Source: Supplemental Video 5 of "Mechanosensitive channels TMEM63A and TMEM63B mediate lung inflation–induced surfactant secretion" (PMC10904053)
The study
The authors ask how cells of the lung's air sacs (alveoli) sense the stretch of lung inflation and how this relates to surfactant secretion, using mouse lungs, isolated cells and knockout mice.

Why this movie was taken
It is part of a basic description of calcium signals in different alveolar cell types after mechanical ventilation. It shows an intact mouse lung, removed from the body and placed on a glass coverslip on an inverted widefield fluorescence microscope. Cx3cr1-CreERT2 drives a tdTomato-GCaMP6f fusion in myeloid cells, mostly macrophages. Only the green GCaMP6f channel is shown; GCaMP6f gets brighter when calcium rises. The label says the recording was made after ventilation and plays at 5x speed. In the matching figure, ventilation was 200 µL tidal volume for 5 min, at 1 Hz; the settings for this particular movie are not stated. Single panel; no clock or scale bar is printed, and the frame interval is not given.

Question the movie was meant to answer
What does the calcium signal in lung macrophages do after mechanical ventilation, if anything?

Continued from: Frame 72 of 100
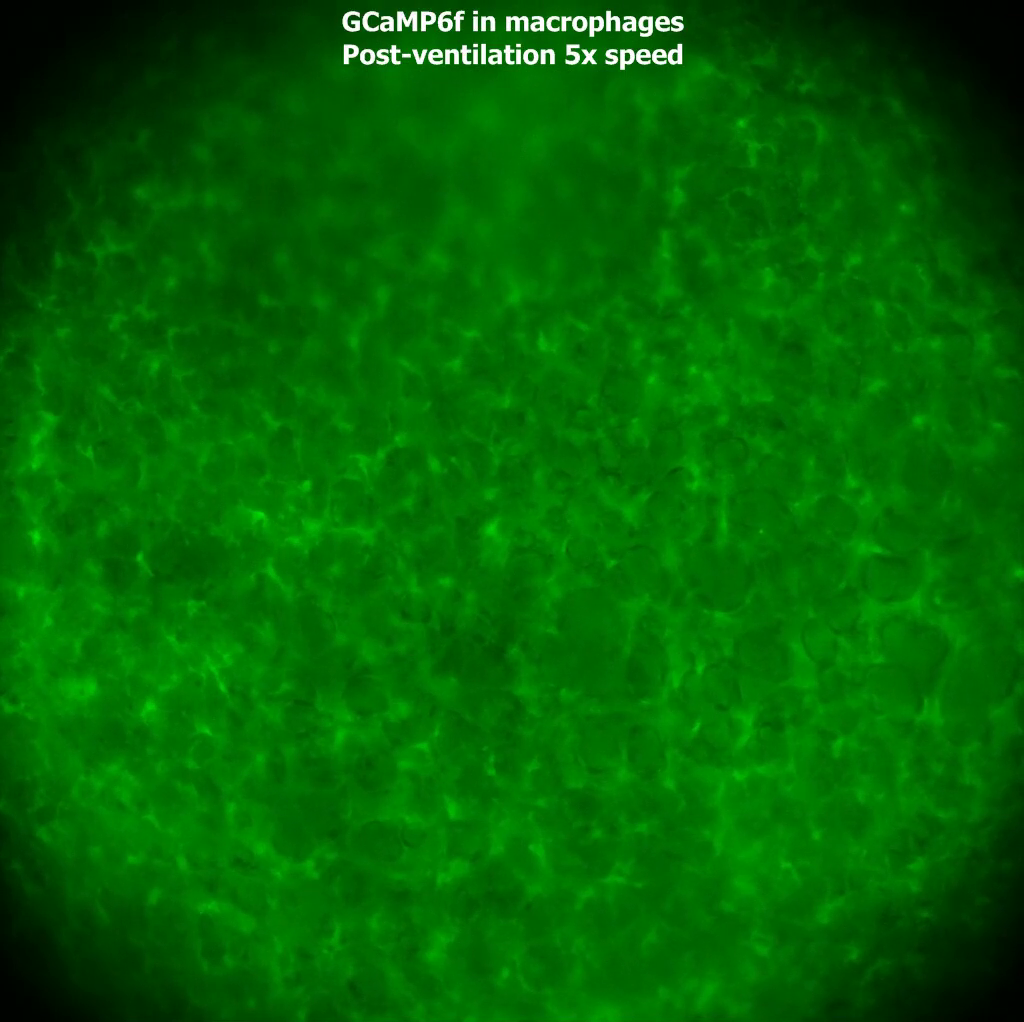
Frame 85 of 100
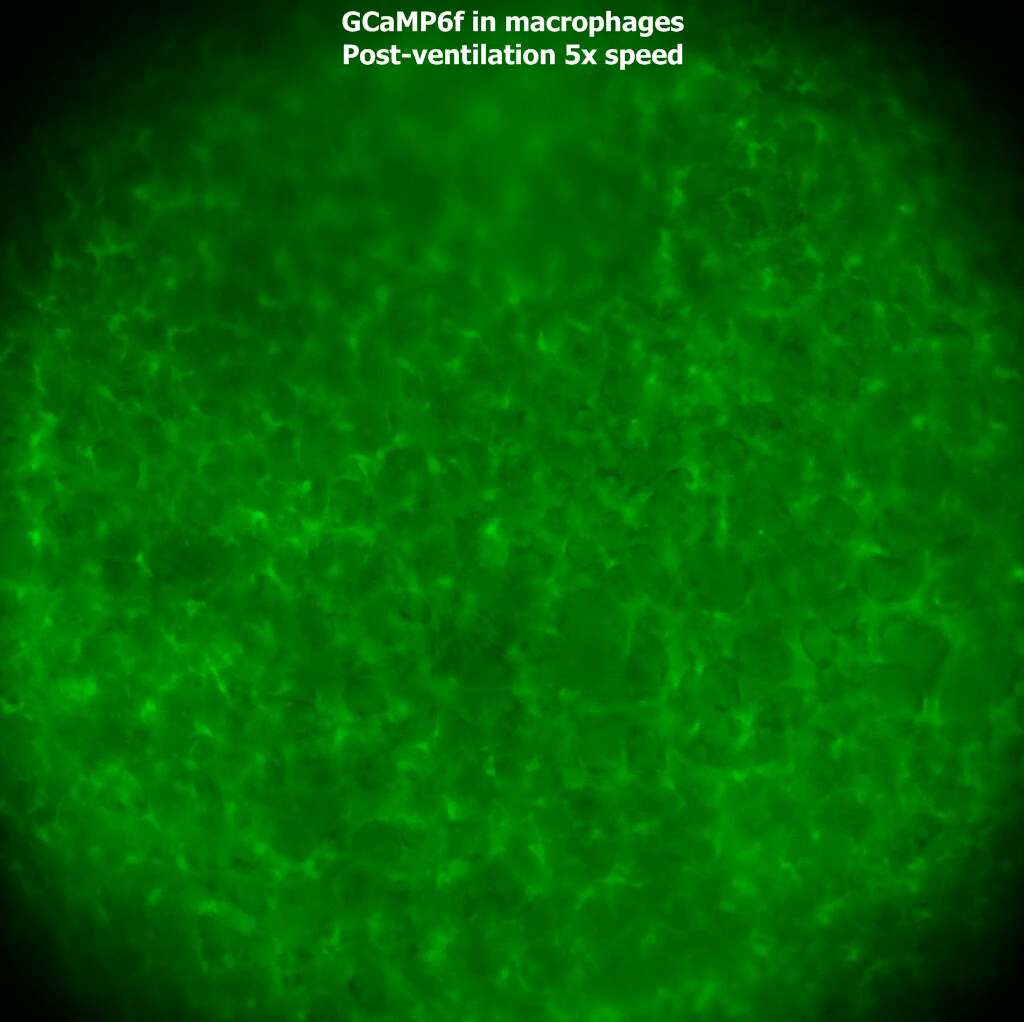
The macrophages remain calcium-silent: the branched cells along the septa, including the brighter cluster, keep the same GCaMP6f brightness relative to each other and to the haze. No flash or spread between neighbours appears.

The lasting quiet also argues against obvious injury in the cells that can be resolved. A macrophage whose membrane ruptured would probably flood with calcium and brighten, then dim as the reporter leaked out; none does either, although damage before recording would be missed.

In other work on live mouse lungs, a 15-second hyperinflation set off calcium oscillations in alveolar type 2 cells, with surfactant secretion (PMC9529882). Companion recordings from this study, also labelled post-ventilation, show type 2 cells flashing out of step. If the epithelium in this lung is similarly active, that activity is not visibly recruiting these macrophages. This makes them less likely to be carrying an ongoing calcium signal after stretch, but leaves open a brief response during ventilation itself.

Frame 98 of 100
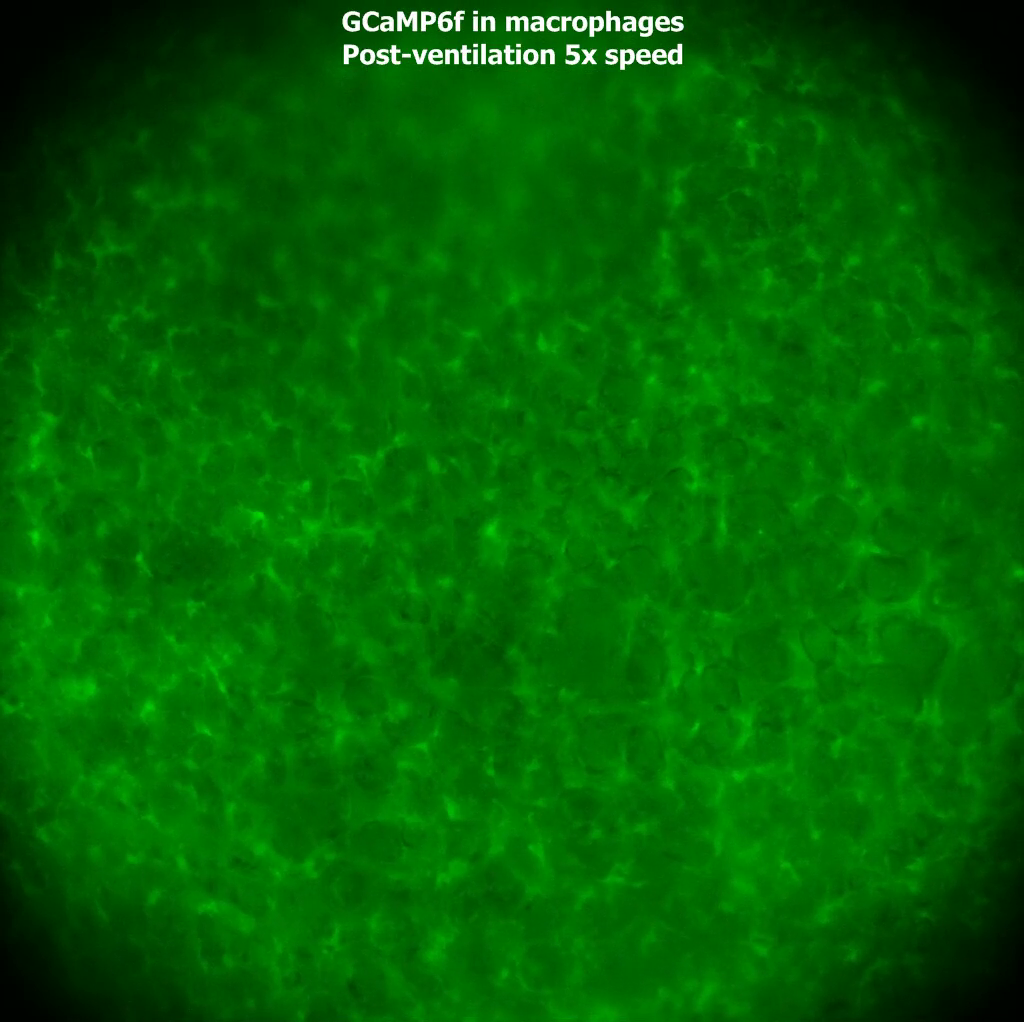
The macrophages end the recording as they began it, with no visible calcium response: the branched cells along the septa, including the brighter cell bodies among the central air spaces, keep their GCaMP6f brightness relative to each other and, within a few percent, to the haze, and no neighbours light up in turn.

So, for the movie's question, these Cx3cr1-lineage cells show no sustained oscillations or spreading waves after ventilation. The simplest reading is that they sit near resting calcium and are not a major source of ongoing calcium signalling after stretch. Any lasting signal that promotes surfactant secretion would then more likely arise in other cells; in companion post-ventilation recordings from the same study, many alveolar epithelial cells and scattered endothelial cells do flash.

Those flashes typically last some 10 to 25 frames, so similar events in resolved macrophages should have been seen here. A brief response during ventilation, very fast transients, and rises of less than about a quarter of a cell's own light remain possible. Rounded airspace macrophages are probably under-represented here, so the result should not be extended to them.

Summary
Labelled myeloid cells, probably mostly interstitial or subpleural macrophages, sit along the septa between alveoli, where inflation could raise their calcium through mechanosensitive channels or through ATP from stretched neighbours. GCaMP6f would report either as flashes, waves or lasting brightening.

None of these is visible. At frame 1, slender branched cells already stand modestly above a haze. Through frames 21, 46 and 72, the same bodies and processes keep their relative brightness, and by frame 98 no cell has flashed, recruited a neighbour or faded alone. The field dims by about 12% and the cells by about 10%, most simply explained by bleaching, since falling calcium should dim the cells more than the autofluorescent part of the haze. With no clock or frame interval, frame numbers are the only reliable times.

The macrophages therefore look calcium-quiet after ventilation. In companion post-ventilation recordings from the same study, many type 2 cells and other labelled epithelial cells, and scattered endothelial cells, do flash; before ventilation, type 2 cells are nearly silent. If such activity surrounds these macrophages, it does not visibly engage them.

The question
After ventilation, the macrophages show no visible calcium transients, oscillations or waves. The movie answers the question partly. Across some 450 bright spots on cell bodies and processes, none rises by as much as 2% above its own slow trend, whereas flashes in the companion recordings reach tens of percent and typically last 10 to 25 frames. The absence of widespread, strong activity is therefore clear.

Whether ventilation changed calcium is not, because there is no pre-ventilation baseline for these cells: a stable plateau, or a response finished before recording, would look similar. Weak signals, below about a quarter of a cell's own light, could be lost in the haze, as could very fast ones between frames. No stimulus shows that these cells can respond, and rounded airspace macrophages are probably under-represented. That last gap matters: in other work, hyperinflation raised calcium in about a third of epithelium-attached alveolar macrophages through connexin 43, without stretching them (PMC12890529).

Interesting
First, the tissue slides slowly and almost as one sheet, by roughly a twentieth of a larger air space over the movie, while shrinking only about 0.2% along the direction of sliding. Some thin air-space rims sharp at frame 1 look softer by frame 98. Septa may be recoiling slightly as air leaves or redistributes, although settling of the lung or tilt could look the same; confidence is low. Recording airway pressure with z-stacks would test it. If real, the macrophages stay silent during very mild unloading.

Second, cell-to-cell brightness differences persist throughout. They probably reflect reporter amount and depth, with moderate confidence, but a stably high-calcium subset is possible. Ratioing GCaMP6f to the fused tdTomato, then calibrating with ionomycin and a calcium chelator, would separate these.

Third, branched cells border many air spaces and meet at septal junctions, placing them to sense septal strain or nearby epithelium without showing calcium activity. The position is fairly clear; its function is a guess. Co-labelling epithelium and capillaries, imaging during inflation, and applying ATP or the Piezo1 agonist Yoda1 would test contact and responsiveness.

